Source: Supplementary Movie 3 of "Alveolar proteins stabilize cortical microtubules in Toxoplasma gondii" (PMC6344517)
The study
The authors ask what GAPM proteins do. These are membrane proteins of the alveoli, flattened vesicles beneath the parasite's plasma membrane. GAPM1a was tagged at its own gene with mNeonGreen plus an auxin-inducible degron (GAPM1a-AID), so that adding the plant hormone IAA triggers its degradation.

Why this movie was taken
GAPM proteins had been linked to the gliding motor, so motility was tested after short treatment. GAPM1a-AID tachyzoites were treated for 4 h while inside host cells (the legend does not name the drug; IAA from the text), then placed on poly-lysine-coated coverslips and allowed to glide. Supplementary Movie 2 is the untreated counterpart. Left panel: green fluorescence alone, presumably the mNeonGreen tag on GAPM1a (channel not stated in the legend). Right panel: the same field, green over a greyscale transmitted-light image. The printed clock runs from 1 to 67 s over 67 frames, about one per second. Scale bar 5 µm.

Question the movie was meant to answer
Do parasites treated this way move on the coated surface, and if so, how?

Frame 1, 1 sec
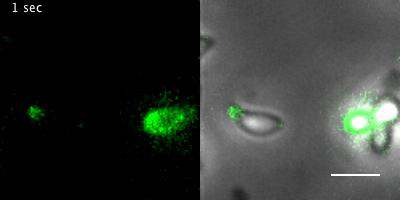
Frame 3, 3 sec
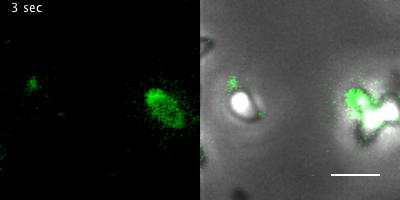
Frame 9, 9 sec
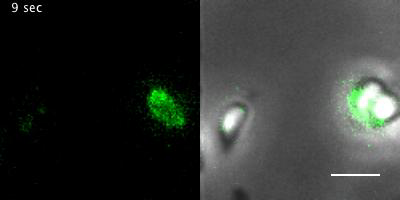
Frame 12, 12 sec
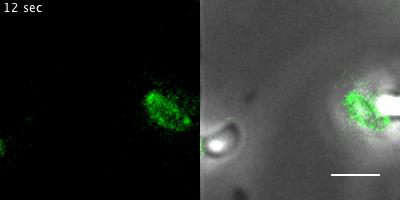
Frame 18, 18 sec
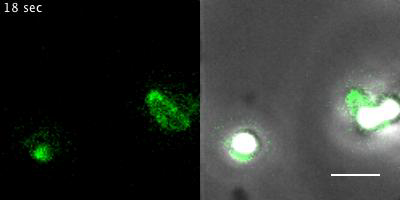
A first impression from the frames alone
Residual GAPM1a signal forms a compact patch just behind a dark tip, suggesting a protected apical compartment. Seen: a patch about 1-1.5 µm wide persists at the leading end; at 14, 36 and 65 s it sits behind a tapered tip while most of the sides are dark. It is irregular at 21 and 25 s and hook-like at 61 s. Established: the apical cap is a distinct alveolar plate behind the conoid. Inference: the patch may be cap GAPM1a that the degron machinery reaches poorly, or a more stable or newly delivered pool. Motility here is therefore tested with an apical pool left, which matters for claims that GAPM1a is dispensable.

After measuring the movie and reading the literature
Leftover GAPM1a at parasite tip, already reported
After the parasite protein GAPM1a is triggered to break down, a small amount stays at one tip of the cell, but the paper itself already reports this and offers the same explanation.

What could not be tested comes first. There is no apical marker, untagged control, synthesis block or patch-against-motility score in this material, so the identity of the patch as apical cap and the reason it survives are inferred. The moving cell is a single parasite.

Untreated Toxoplasma carries GAPM1a over the whole cell (Movie 2). In the treated movie, one isolated parasite shows a patch about 1 µm across at one pole, in 52 of 54 usable frames, without fading over 67 s. A fainter spot lies toward the other pole in 48 of 54 frames. The core observation is therefore real, and the first reader missed the second, probably basal, remnant.

Three details need narrowing. The sides look dark partly because the background is clipped to zero: in eight end-on or tilted frames visible green rises 4.5-fold, more than the 1.3-1.6-fold in the one comparable untreated frame. Dim body signal is likely but not proven. The dark tip in front is not stable; the patch lies behind, on or beside it, and sometimes off the cell, as channels taken at different moments would give. Leading end is mixed: the patch points along the step just made in 33 of 37 cases, but along the next in only 18 of 35.

The best explanation is uneven degradation. In the two treated time-lapses opened, green-positive parasite area falls from 0.99 to 0.19 and from 0.95 to 0.06; in untreated Movies 9 and 7 it goes from 0.94 to 0.94 and 0.85 to 0.65. What is left in treated cells sits at the ends. Published panels agree: caps at 2-8 h and none at 18 h in Fig. 2f, apical signal in Fig. 4a and 4d. Fig. 4d at 4 h also shows weak side signal, so the pool is enriched apically rather than exclusive; there the apical green outlasts orderly microtubules.

The paper says this outright: signal 'persisted at the apical and basal ends', possibly through proteasome inaccessibility or a hidden AID tag, with an average fall from 982 to 98 molecules per µm² at 4 h. Delivery of new protein remains untested; GAP40, a different IMC protein, is essentially fixed in mature cells (PMC4134349).

What remains is a caution that 2D motility was judged with apical GAPM1a still present. It follows from published data, the authors already say defects may be missed, and 3D movement was impaired at 4 h anyway. The finding is ordinary and already reported.

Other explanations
1. Autofluorescence or debris: about 0.03. Against: signal gone at 18 h in the same line, whole-body in untreated cells. Untagged green control not available.
2. Purely optical (only one end in focus or above the black level): about 0.04 as sole cause; it does contribute (zero background, 4.5-fold flares). Against: untreated Movie 2 cells show whole bodies in all postures in the frames viewed. Its display range jumps (background 0 to 31), so brightness is not comparable between movies.
3. Newly delivered GAPM1a: about 0.1 as the reason for sparing; untested. GAP40, a different integral IMC protein, is essentially fixed in mature parasites (PMC4134349), which speaks only against lateral redistribution, not against delivery.
4. Microtubule-end retention instead of a cap-plate compartment: undecided. For: Fig. 4a and text. Against as the whole story: in Fig. 4d at 4 h the apical green remains although the microtubules look broken up.
5. A separate dark compartment in front of the patch: unlikely; offset varies and channels are out of step.

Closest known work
PMC6344517 (source, opened): nearest. Same protein, line and 4 h time, same apical and basal persistence, same inaccessibility proposal. Left as new: only that a live, moving extracellular parasite shows it.
PMC4134349 (opened, passages): GAP40 essentially fixed in mature parasites; different protein, no degron.
Not opened, abstracts only: PMC2936552 (ISP1 marks the apical cap as an IMC region), PMC4742064 (GAP40, GAP50 and GAPMs in IMC formation), PMC8546650 and PMC7228768 (apical cap proteins and microtubules).

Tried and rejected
Leading-end test against the next step: 18 of 35, chance level; against the previous step: 33 of 37. My first draft used only the next step and called leading end unsupported; corrected to mixed. Patch fading: none. Fixed set-back behind a dark tip: rejected. Comparing brightness with Movie 2: dropped, display range jumps. Whole-body segmentation merged cell and edge halo in early frames, so the phase-bright centre was used. Hook at 61 s: single frame, not pursued.

